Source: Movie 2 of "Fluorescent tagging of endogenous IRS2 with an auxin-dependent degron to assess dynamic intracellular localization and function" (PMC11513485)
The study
The authors used CRISPR/Cas9 to tag the endogenous adaptor protein IRS2, which acts downstream of the insulin and IGF-1 receptors, in human breast cancer cells. The tag, at the N-terminus of IRS2, combines an auxin-inducible degron, 3x-FLAG and the green fluorescent protein mNeon-green.

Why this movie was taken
To follow the tagged IRS2 in individual living cells when serum conditions change. The cells are MDA-MB-231 triple-negative breast carcinoma knock-in cells. From the file order and the text, this is most likely the serum restoration experiment: cells begin serum-starved (medium lacking FBS) and are then kept in complete medium with 10% FBS; the file itself carries no treatment label. Green is mNeon-green-tagged endogenous IRS2; there is no separate nuclear or membrane marker. Single panel, live confocal imaging, 20x objective, 37 °C. The text gives an 8 h imaging period with hourly images, but the file has about 39 distinct frames, so the exact frame interval is unsure. No clock is printed. Scale bar 10 µm.

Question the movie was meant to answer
Where is IRS2 within individual cells, and does its distribution change over the imaging period?

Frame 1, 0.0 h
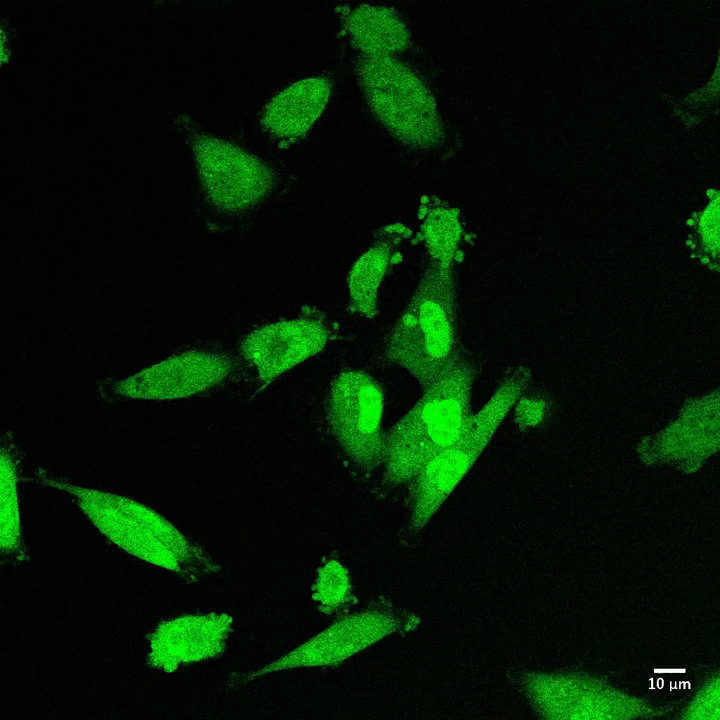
These MDA-MB-231 cells carry mNeon-green on their own IRS2, so the signal reports where the endogenous adaptor resides. In other work, activated insulin and IGF-1 receptors phosphorylate IRS2 on tyrosines, and it then recruits PI3K and other effectors, supporting metabolism, survival and invasion. That job places it in the cytoplasm and near the membrane, so any nuclear pool would suggest an additional role. Serum supplies growth factors that drive this pathway; starved cells have probably just been returned to it, and the experiment asks whether IRS2 then changes compartment.

At the outset the population is split. Most cells spread IRS2 diffusely through the cell body, with little contrast between nucleus and cytoplasm, whereas four neighbours in the central cluster concentrate it in compact ovals, almost certainly nuclei although no nuclear marker confirms this. Small darker patches inside some ovals may be nucleoli that exclude it. Since these cells share one medium, nuclear enrichment probably depends on individual cell state, such as cell-cycle stage or kinship, rather than serum alone. No cell shows a continuous membrane rim of IRS2. Spindle-shaped cells look spread and polarised, while several rounded ones are covered in blebs, which could reflect contractile motility, recent division, poor attachment or stress.

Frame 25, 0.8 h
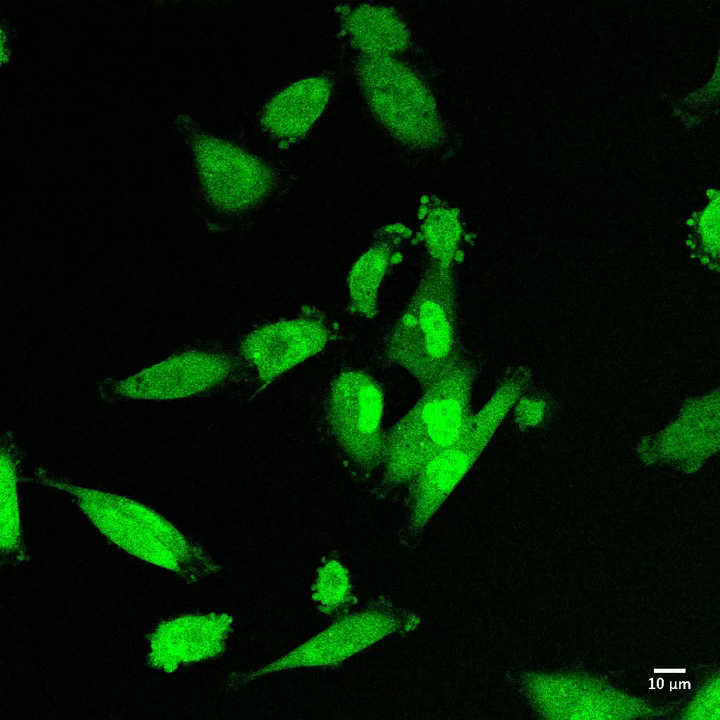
IRS2 has not visibly changed compartment: the same four clustered cells keep it concentrated in their probable nuclei, and their neighbours keep it diffuse, with no membrane rim appearing. Even the blebs on the rounded cells keep the same number, shape and position. In other cells, active blebs swell and retract within minutes as actomyosin rebuilds beneath the membrane, and migrating cells would normally shift over most of an hour. Such complete stillness therefore suggests that these frames repeat nearly the same moment and that the labelled time overstates the real interval, so this is weak evidence for stable IRS2 localisation. Arrested blebs in stressed cells are possible, but would not explain why the spread cells are equally still.

One cluster cell also holds IRS2 in a small round body beside its main oval. This could be a micronucleus, common in genomically unstable cancer cells, although a cytoplasmic aggregate or vesicle is also possible.

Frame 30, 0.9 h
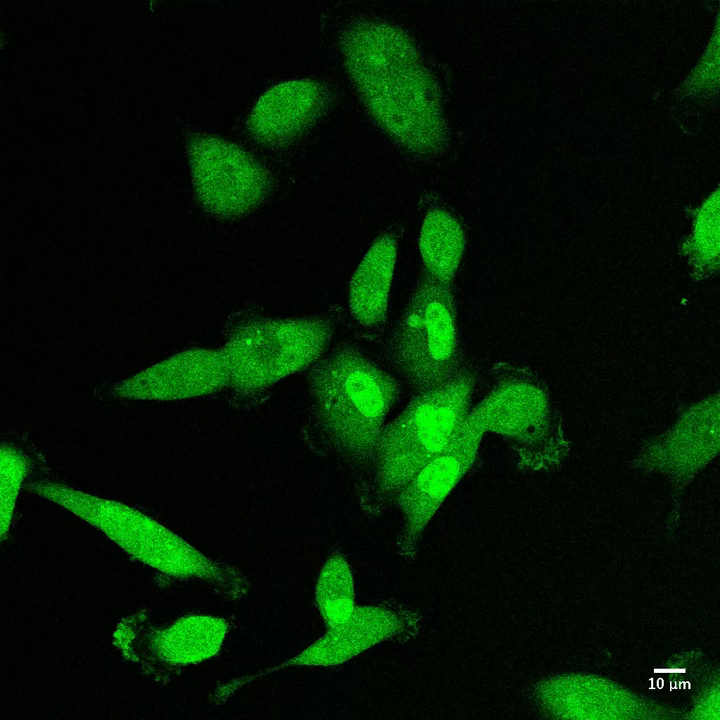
The blebbing cells have recovered and begun to spread: most blebs are gone, and several of these cells are now smooth ovals or push out thin, ruffled margins, most clearly the small rounded cell beside the central cluster, which has broadened and ruffles along its outer edge. Such reversal argues against dying cells. Serum is a plausible trigger, since in other cells its growth factors activate PI3K and Rac, driving branched actin at the edge, but reattachment after handling could do the same. So much remodelling appears in one step after the stillness, supporting the idea that images are repeated and that this step spans about an hour.

IRS2 keeps its pattern despite this reshaping. The same four cells retain it in their nuclei, now with clearer nucleolus-like gaps, and the small body beside one nucleus persists, favouring a micronucleus over a transient vesicle. Cytoplasmic dimming in the flattening cluster cell may reflect thinning rather than import. The bright patch where two lower cells touch could be overlap or a nucleus.

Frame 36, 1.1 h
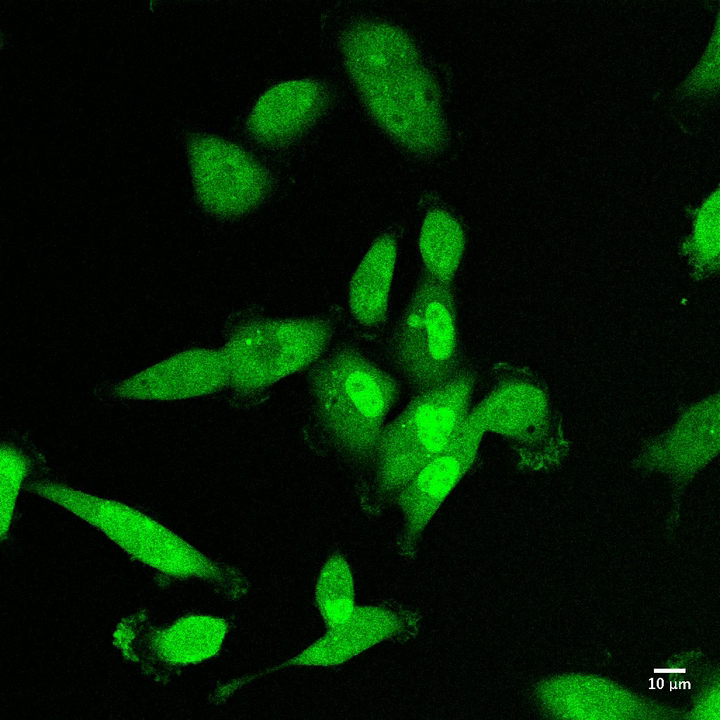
The cells and their IRS2 have not visibly changed. The same four cluster cells keep IRS2 in their probable nuclei, the small body stays beside its nucleus, and the rest remain diffuse. Even the folds of the ruffling margins hold their exact shape, although in other migrating cells ruffles rise and collapse within minutes. This again points to a repeated image, as in the earlier still stretch, so the interval adds no independent evidence that IRS2 is stably retained in those nuclei.

The held view does show that IRS2 reaches the ruffled edges, most clearly in the cell flanking the central cluster and the rounded cell near the long spindle. That would suit an adaptor supplying PI3K where actin is remodelled, but folded membrane also stacks more cytoplasm in the optical path, so recruitment cannot be inferred without a cytosolic or membrane reference.

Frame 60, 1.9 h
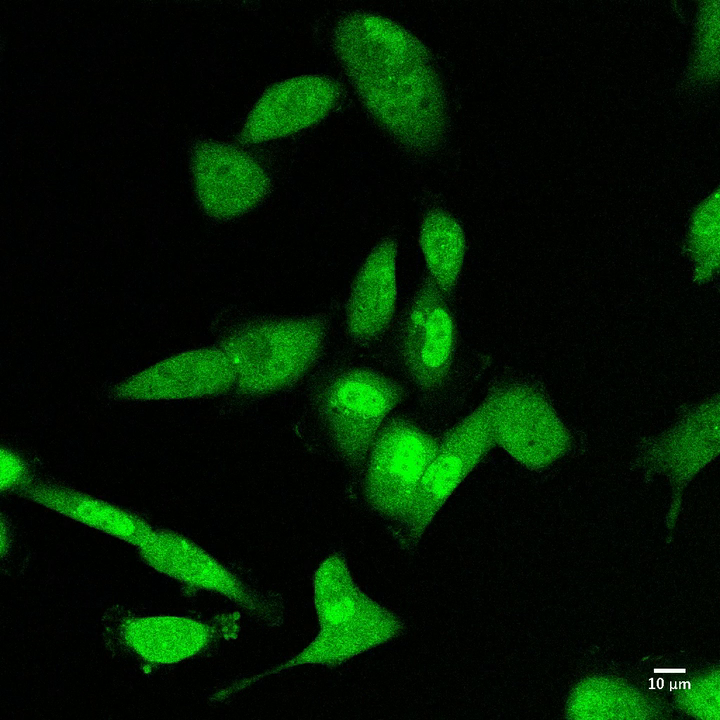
IRS2 stays nuclear in the same four cluster cells while their bodies contract, shift and separate, which is better evidence for retention than the repeated images. One of these nuclei has turned within its cell and keeps its nucleolus-like gaps. The lowest cell's nucleus stands out less, which could reflect a focus change or modest redistribution. The suspected micronucleus persists, fainter.

Protrusion has given way to smoother edges: the flanking cell has lost its ruffles and become a broad, blunt body. Probably actomyosin tension now balances branched-actin growth there. Recovery is not uniform, however; the rounded cell near the spindle carries a fresh cluster of blebs, so blebbing can return in serum.

The long spindle now reads as two cells end to end, one with an IRS2-enriched oval, probably its nucleus. They may have overlapped before, or one migrated in; no division was seen. In the lower pair, the bright patch survives reshaping, favouring a nucleus over simple overlap.

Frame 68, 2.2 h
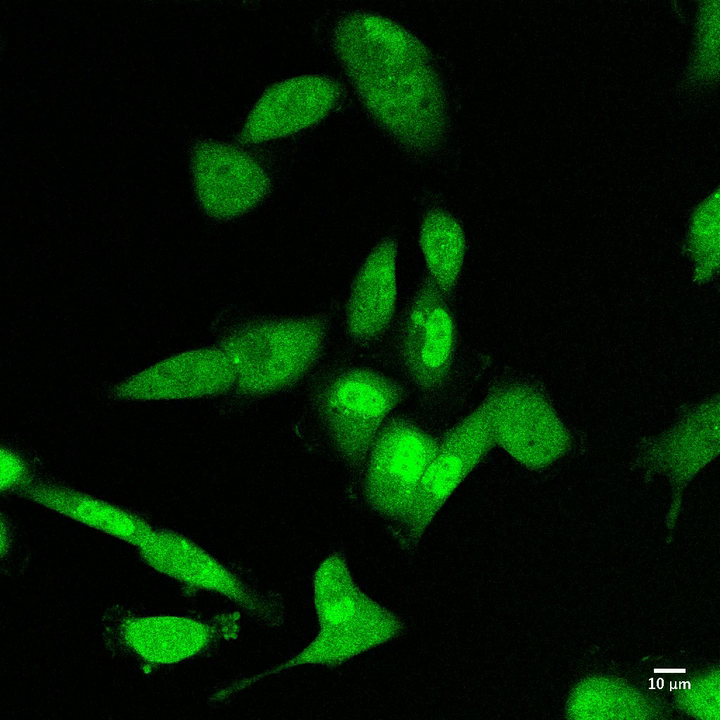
The cells have not visibly moved and IRS2 has not changed compartment. Even the fresh blebs on the rounded cell near the spindle keep their exact arrangement, so this is probably another repeat of one image and adds nothing independent on how long IRS2 stays nuclear.

The held view does show that nuclear enrichment is a matter of degree. The enriched cluster cells still hold IRS2 in their cytoplasm, strongly in the lower two and faintly in the cell with the suspected micronucleus, so the adaptor is shared between compartments rather than emptied into the nucleus. The sharp edges of these ovals suit interphase nuclei with intact envelopes. At the other extreme, the broader cell of the touching pair left of the cluster has a darker rounded area, which could be a nucleus poor in IRS2 or a large vacuole. If it is a nucleus, cells in the same medium differ in how they balance IRS2 import, export or retention.

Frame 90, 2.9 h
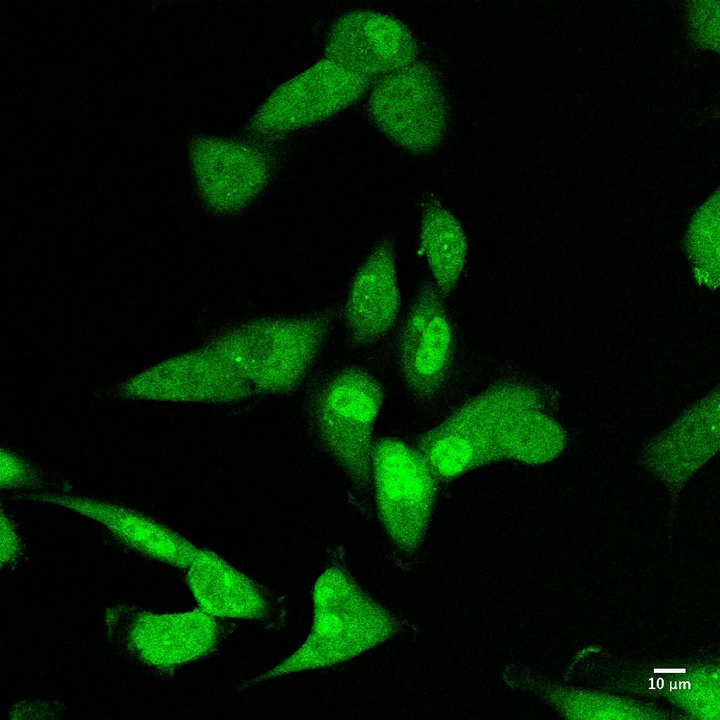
IRS2 remains nuclear in the four cluster cells while they move and reshape, but two of them now concentrate it there less. In the cell with the suspected micronucleus the nuclear signal has slipped by about 8% in this step and its nucleus-to-cytoplasm ratio from about 2.5 to 2.3; in the neighbouring cell the ratio has gone from about 2.4 to 1.9. The field as a whole has kept its brightness, so bleaching is an unlikely cause, and slow net export or weaker retention is possible. Another cluster cell has withdrawn the long tail it trailed past its neighbour, and its nucleus has rounded, probably as stretch was released, with IRS2 still concentrated in it.

At the top, two cells that have been apposed since the first image have drawn apart along a visible boundary. The upper keeps an IRS2-bright, nucleus-like patch that already stood out as strongly at 1.9 h, and the lower stays diffuse, so no division is needed to explain them. The lower pair, also two separate cells at the start, now overlap as one triangle with two bright ovals, probably one nucleus each.

The rounded cell by the spindle has again lost its blebs and ruffles at one side, so blebbing there is reversible. Its spindle neighbour has shortened and touches it.

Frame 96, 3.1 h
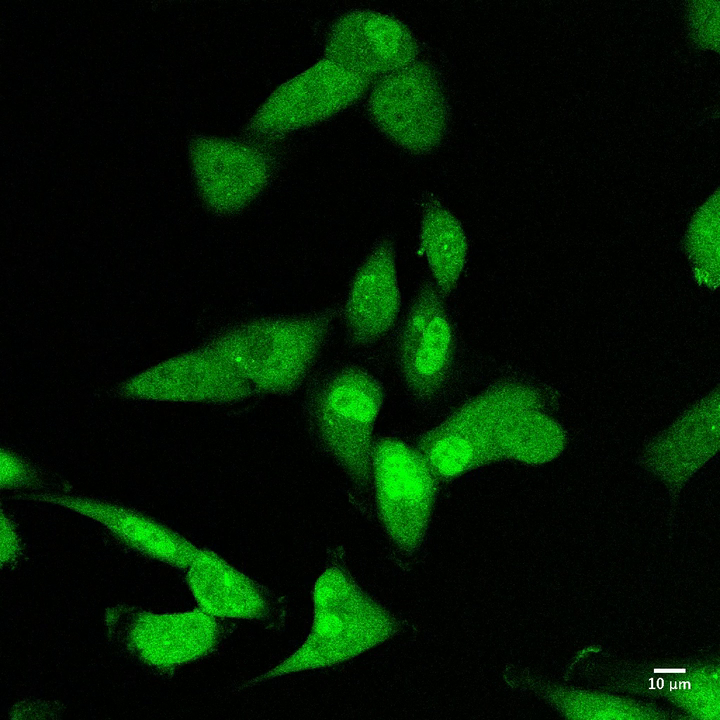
Neither the cells nor their IRS2 visibly changed. The adaptor stays concentrated in the same probable nuclei, and even the thin frayed margins at the cell tips keep their exact form. Living edges would normally remodel within minutes, so this is probably another repeat of one image and adds no independent evidence that IRS2 is retained in nuclei.

The held view does show a minor third pool. Several cells carry small IRS2-bright dots in the cytoplasm, the brightest in the touching pair left of the cluster and fainter ones beside the nucleus of the nearest cluster cell. These could be endosomes, since activated insulin and IGF-1 receptors are known to signal after internalisation, or they could be protein clusters. Autofluorescent lysosomes would look similar, and without an untagged control or endosome marker these cannot be told apart. Either way the dots hold little of the signal, so most IRS2 remains diffuse in the cytoplasm or nucleus.

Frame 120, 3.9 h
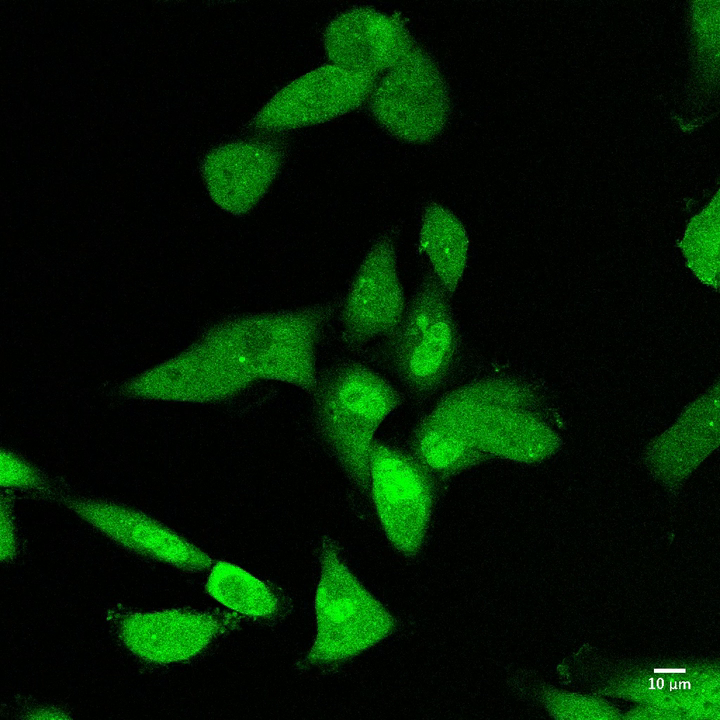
The clearest shift is in the cell at the spindle's lower end, which has contracted into a compact body where IRS2 is bright in the cytoplasm and poor in a sharply outlined oval, probably its nucleus, at about three quarters of the cytoplasmic level. A fainter oval was already visible there, so contraction may have concentrated cytoplasm around a nucleus already low in IRS2, though export or reduced retention could contribute. Early mitotic rounding is possible, but nothing shows division.

The four cluster cells still keep nuclear IRS2, but its enrichment is weakening in more than one. The nucleus-to-cytoplasm ratio has fallen from about 1.9 to 1.75 in the cell below the one with the suspected micronucleus and from about 1.9 to 1.6 in the lowest cell, where the cytoplasm also brightened. The upper spindle cell's nucleus has dimmed too. Cell-by-cell differences persist, yet these changes run the same way. The flanking nucleus is now partly overlain by two overlapping diffuse cells. The suspected micronucleus persists.

The overlapping lower pair has withdrawn its long tail, as adhesions probably released under actomyosin tension. One bright oval remains clear and the other shows only as a small patch at the edge, probably through overlap or focus. The lower rounded cell has separated from its neighbour and carries small blebs at the facing edge.

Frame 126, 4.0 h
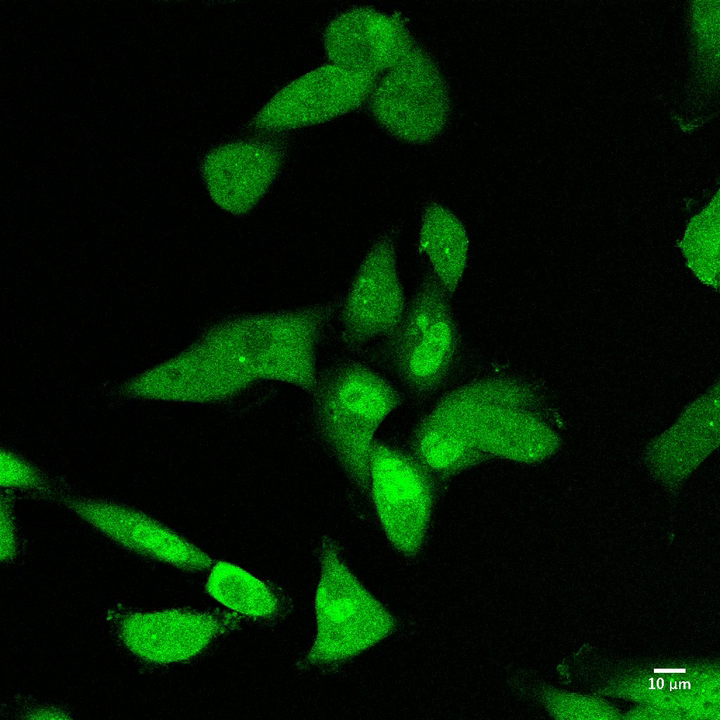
Neither the cells nor their IRS2 visibly changed. The small blebs on the lower rounded cell and the frayed edges of the overlapping pair keep their exact form, so this is probably the same image held again. It adds no independent evidence that nuclear IRS2 is stable, and cannot show whether the compact cell beside the spindle is heading into mitosis.

The held view does refine one earlier reading. The small IRS2-bright body I called a suspected micronucleus seems to taper into a thin stalk that reaches toward an indented side of the main nucleus. It may therefore be a nuclear bud still joined to that nucleus, which would let IRS2 pass between them through shared nucleoplasm. A separate micronucleus would instead need its own import, which in other cells is often defective. A DNA or lamin marker would be needed to decide, and a cytoplasmic structure lying close by remains possible.

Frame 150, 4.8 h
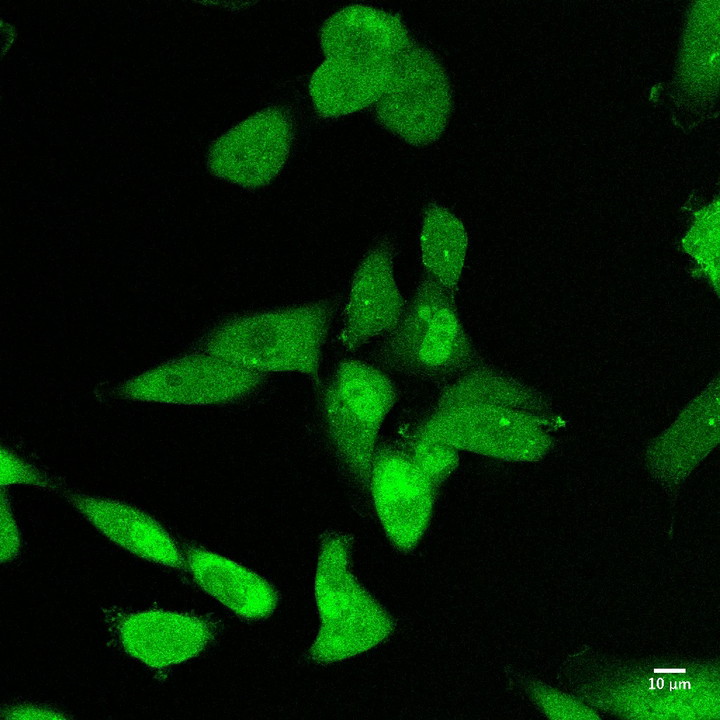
The compact cell beside the spindle has lengthened again while keeping an IRS2-poor oval inside brighter cytoplasm. Mitotic rounding is therefore unlikely, and low nuclear IRS2 in this cell outlasts the contraction that might have exaggerated it. The cell with the suspected nuclear bud has spread into a broad, thin body, yet its nucleus and the small body stay IRS2-rich, at about 2.3 times the cytoplasm.

Elsewhere the enrichment is fading in several cells together. The cell below it has lost about a fifth or more of its nuclear signal since 0.9 h, and its nucleus-to-cytoplasm ratio is now near 1.65. In the lowest cluster cell the ratio has dropped to about 1.2, mostly because its cytoplasm has brightened, and the bright patch in the upper top cell and the oval in the lower overlapping pair have also lost contrast. Total field brightness has not fallen, so bleaching does not explain this. Net movement of IRS2 out of nuclei is plausible, although cell thickness and focus contribute. The flanking nucleus now sits, dimmer, in a small lobe against the lowest cluster cell, apart from the two diffuse overlapping cells, so it probably belongs to a third cell.

At the top, the elongated cell has withdrawn its tail and packed against its neighbours, probably by releasing rear adhesions. The lower rounded cell now blebs around most of its edge.

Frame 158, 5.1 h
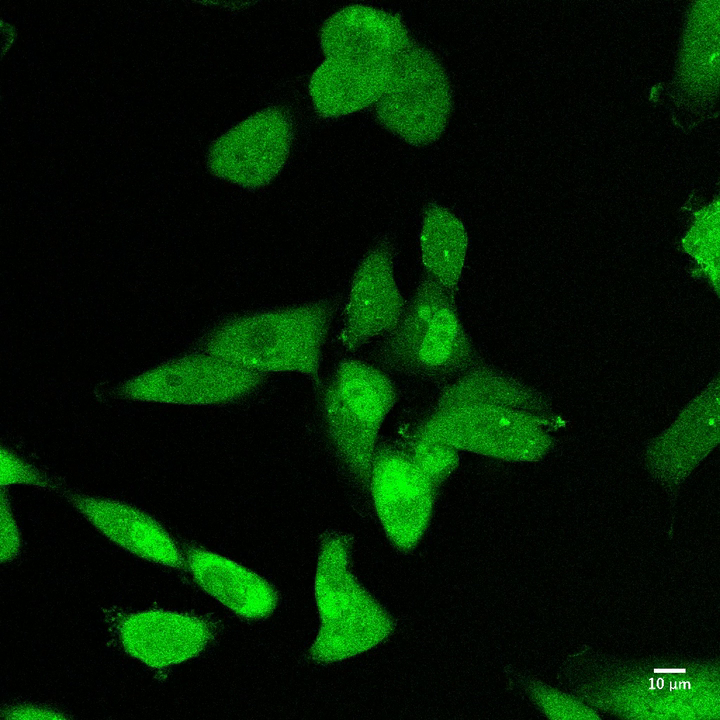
The cells did not visibly move and IRS2 did not change compartment. The blebs around the lower rounded cell and the frayed upper end of the overlapping lower pair keep their exact form, so this is probably the same image held again and adds no independent evidence on how long IRS2 stays nuclear.

The held view does show how far the lowest cluster cell has shifted. Its brightest patch lies where its nucleus lay in the previous images and still carries small nucleolus-like gaps, so it is probably the nucleus, but it now exceeds the cytoplasm by only about a fifth. The slightly dimmer area beside it is more likely cytoplasm than a second nucleus, although a vacuole is possible. In this cell the nucleus has dimmed only slightly while the cytoplasm has gained signal, which could mean IRS2 has left the nucleus, or that contraction has piled up thicker cytoplasm in the optical path. Without a nuclear marker these cannot be separated in one cell. The firmest enrichment remains in the two cluster cells with sharply outlined nuclei.

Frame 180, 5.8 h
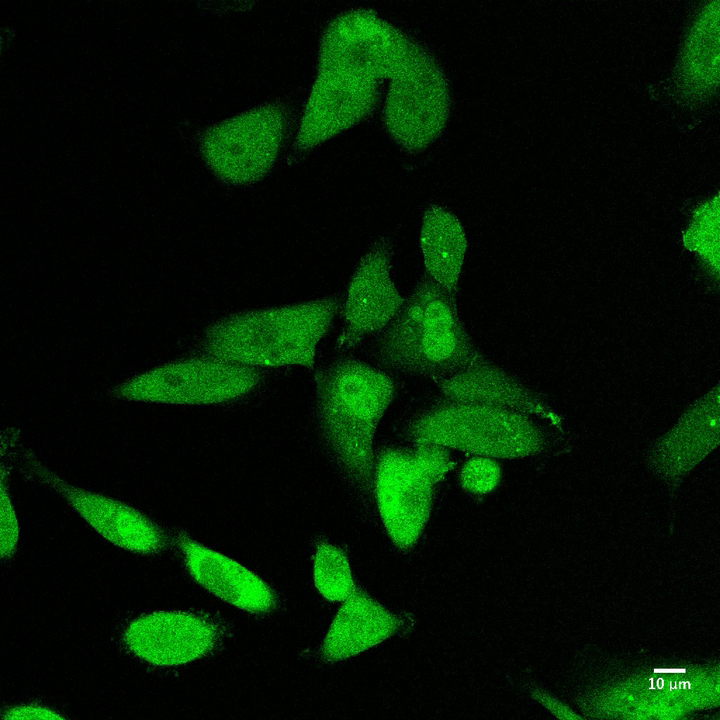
The lower overlapping pair has pulled apart into a small oval and a larger triangle joined at a narrow contact. They were two separate cells in the first image, so the two bright ovals seen while they overlapped were probably their two nuclei. Neither cell now shows a clearly enriched nucleus, so the contrast there has faded as they separated, partly perhaps because overlap had exaggerated it.

Near the lowest cluster cell, a compact IRS2-rich sphere about 12–13 µm wide has appeared where the flanking lobe bulged, and the lobe has lost its distinct bright oval and is frayed. The lobe's cell probably rounded up and detached, although a drifting cell or apoptotic fragment would look similar.

The two sharply outlined nuclei stay enriched but at a lower level: the more waisted one has lost about a quarter of its signal since the first image and its suspected bud has dimmed with it. The matching decline suggests both share one IRS2 supply or one cause of loss. The cell below the spindle keeps its IRS2-poor oval, while the upper spindle cell's nucleus exceeds its cytoplasm less than before. The lower rounded cell's blebs have shrunk again, and the top cells have elongated and opened a gap.

